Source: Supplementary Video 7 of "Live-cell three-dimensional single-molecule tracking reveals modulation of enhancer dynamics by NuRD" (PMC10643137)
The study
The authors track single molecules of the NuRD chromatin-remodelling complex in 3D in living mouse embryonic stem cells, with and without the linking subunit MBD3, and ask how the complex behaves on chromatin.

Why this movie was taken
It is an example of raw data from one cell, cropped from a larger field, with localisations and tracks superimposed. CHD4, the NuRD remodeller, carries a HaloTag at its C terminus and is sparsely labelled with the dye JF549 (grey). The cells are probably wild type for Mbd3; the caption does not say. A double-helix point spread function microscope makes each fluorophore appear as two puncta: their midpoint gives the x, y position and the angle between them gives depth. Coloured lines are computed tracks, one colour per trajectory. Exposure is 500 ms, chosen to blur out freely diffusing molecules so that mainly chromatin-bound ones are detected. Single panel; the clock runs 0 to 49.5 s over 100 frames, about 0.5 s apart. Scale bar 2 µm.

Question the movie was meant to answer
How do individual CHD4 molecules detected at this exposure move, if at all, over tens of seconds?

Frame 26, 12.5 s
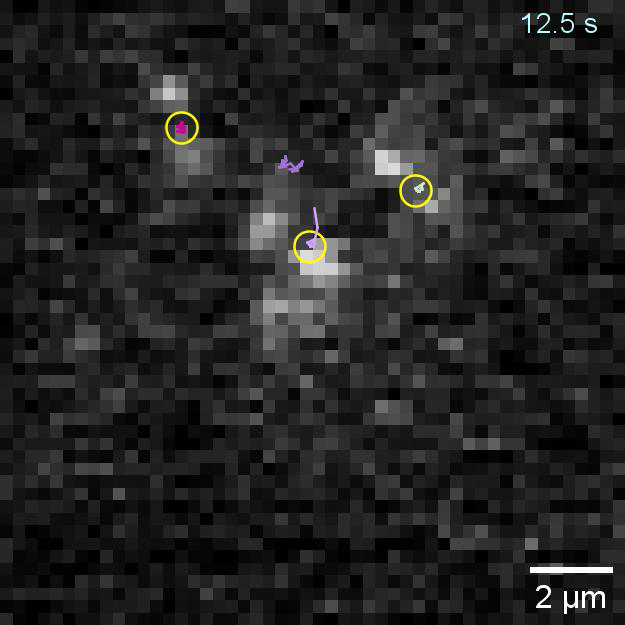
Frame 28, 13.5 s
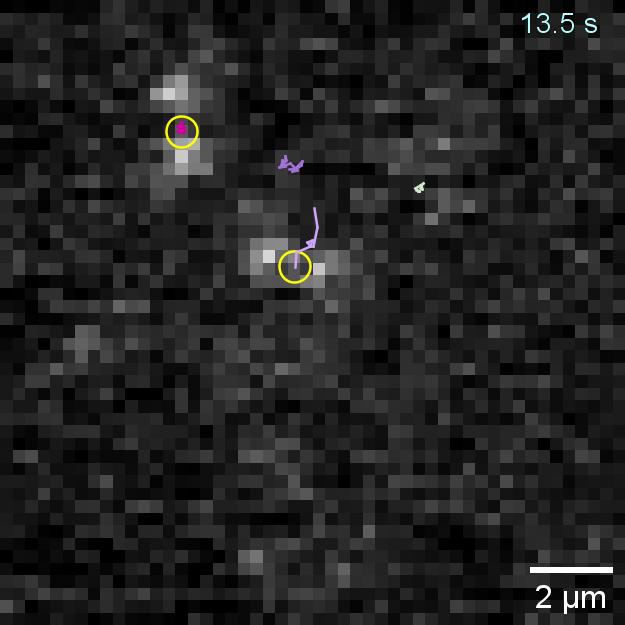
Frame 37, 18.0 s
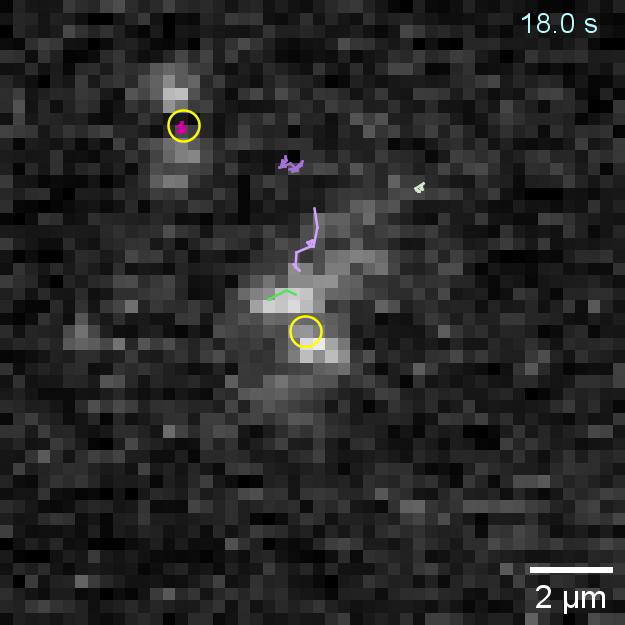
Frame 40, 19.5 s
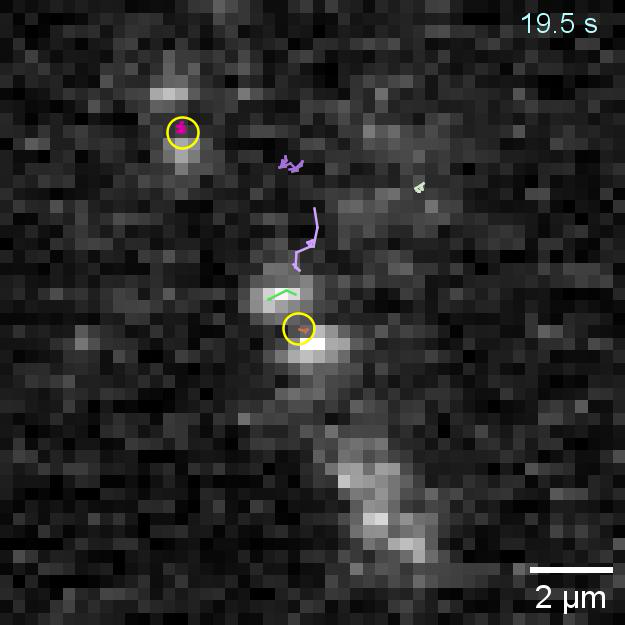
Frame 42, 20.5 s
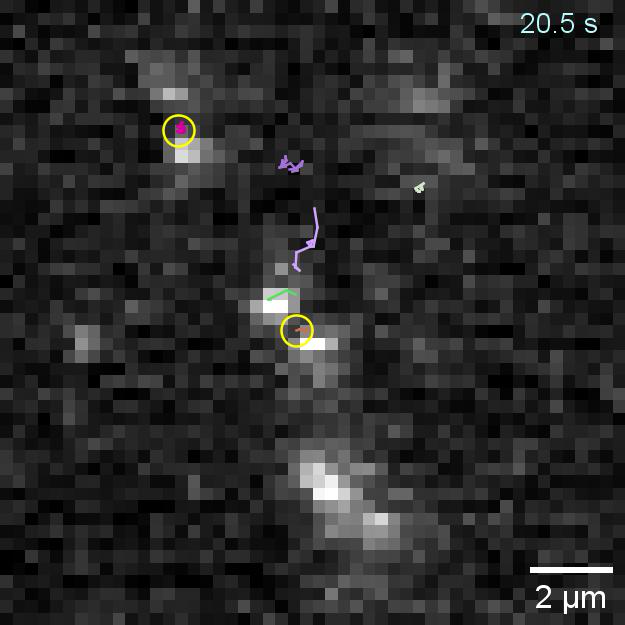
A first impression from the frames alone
A recurring intermediate pace, between jiggling and free diffusion, that the tracker mostly misses. Seen: bound pairs often move about 0.1 µm or less per frame and dispersing light moves 1 to 2 µm. These four episodes mostly show steps of about 0.2 to 0.6 µm with two recognisable puncta, and several pairs rotate by about 25 to 35 degrees, implying depth change. Only the first episode is localised. Inference: CHD4 may have a slow mobile state, such as repeated brief contacts or compact local exploration. Because smeared pairs fail localisation, the 500 ms tracks would under-count it and make the population look more cleanly bound than it is. Few steps are available, so a continuous range of speeds is not excluded.

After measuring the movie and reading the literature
In-between steps, mostly explained by known switching
Some light spots from CHD4 molecules shift by an in-between distance from one half-second picture to the next and are often left out of the displayed tracks, but known movement of bound chromatin plus rapid switching between bound and free can produce such steps, so a separate slow-moving state is not shown.

CHD4 in these movies mostly sits still or disperses. The first reader saw a third pace and proposed a slow mobile state that the tracker misses. What cannot be tested here comes first: the raw data cannot be refitted with the authors' software, so neither the number of states nor the reason for missing tracks is settled.

Seen. Of four named episodes, one is firm, one good, one rests on two steps and one cannot be fitted. Still pairs step about 0.07 µm per frame. The tracked molecule moves in bursts of 0.34-0.47 µm with near-rests between, ending 1.46 µm away. The lower pair keeps its two-spot shape for five frames while stepping 0.23-0.58 µm. A blind search for three or more middle steps in a row found 3, 9 and 2 runs in the three 500 ms cells, against 0.29, 2.0 and 0.04 with shuffled frames. At least two of the 14 look like identity swaps.

Inferred. The tracked molecule resembles the paper's fast, drifting bound class, though it is quicker and travels further. The others fit rapid alternation between bound and free. At 20 ms half of CHD4 tracks contain both, with apparent spells of 134 ms free and about 260 ms bound. Simulated switching at such rates, blurred over 500 ms, gives 46% middle steps. Runs of four were about 5 in 449 links, in the range of switching (0-3.4% of windows) and well below steady slow diffusion (11-36%), although still molecules dilute the observed figure. Against this reading, bound spells of 5 s give few middle steps and no runs of four, and the paper argues that binding is long. The one 20 ms control molecule shows the effect in 1 of 3 transitions.

Missing from the tracks. Seven of 14 runs have no author localisation. The 500 nm linking limit may contribute, but it does not explain an unlocalised run of 0.21-0.25 µm steps, nor still pairs left uncircled. Blur is not shown to be the cause: my detector finds simulated pairs well into this range. The tracks do under-report the pace in these three cells; why is open.

Closest work: yeast remodellers show intermediate diffusion from bound-free transitions, with a dominant intermediate state essentially excluded (PMC8352589). The source paper's three-state 20 ms fit was slightly better but set aside.

Conclusion: modest and partly real; known switching and chromatin motion are the likeliest cause, and a distinct state is not excluded.

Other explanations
1. Steady intermediate state, D 0.05-0.2 µm²/s: about 15%. For: episode 2 is one run of four; the three-state fit of 20 ms CHD4 data has the lowest BIC (0.068, 0.222, 1.126 µm²/s); one 20 ms track has lag-10 MSD 0.21 µm². Against: authors call the gain small; 0.22 is near the 20 ms precision floor of 0.18; that track may be switching.
2. Continuous range of speeds: about 12%. Step counts cannot exclude it. Whole-nucleus movement is opposed by still pairs in the same frames.
3. Identity swaps, overlapping pairs, misfits: about 13% as the main cause. Shown to happen: the static newcomer at frame 95 refits 0.65 µm away when other light overlaps, and at least 2 of 14 blind runs contain implausible turns. Shuffling alone gives far fewer runs, but breaks up genuine slow dispersal too.
4. Localisation error: excluded for episodes 1-2 (still-pair steps at most about 0.17 µm in good fits).
5. Motion blur blocking localisation (the reader's cause): not shown. In my simulation pairs at D up to 0.2 are nearly always found and at 0.4 in 91% or more, but my detector is not easy-DHPSF, whose thresholds depend on angle.

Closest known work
Nearest: PMC8352589 (eLife 2021, opened by passages). Yeast remodellers show intermediate apparent diffusion from molecules passing between bound and free, and a dominant intermediate state is essentially excluded. Same explanation; differs in species, remodellers and fast 10 ms frames. Left as new: the appearance of such steps as recognisable double-helix pairs in 3 CHD4 movies at 500 ms, often missing from the tracks.
PMC10643137 (source, opened in parts): same movies; slow/fast bound states and switching.
PMC4095940 (eLife 2014, opened by passages): three diffusing populations and local exploration by P-TEFb; other proteins, fast imaging.
PMC5809147 (Spot-On) and PMC9997658 (ExTrack): not opened, abstract listing only; bias from molecules moving out of focus, and confounding rapid transitions.

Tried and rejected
Drift or splicing. Episode 4 as a moving pair. Step histogram as a test of two against three states: overlapping predictions. Fixed-lag chance control: weaker than frame shuffling because still molecules persist across lags. The 500 nm limit as the full cause of missing tracks: dropped after the unlocalised 0.21-0.25 µm run. The relaxed detector recovers only 129/148, 144/204 and 46/65 author positions, so counts are indicative.

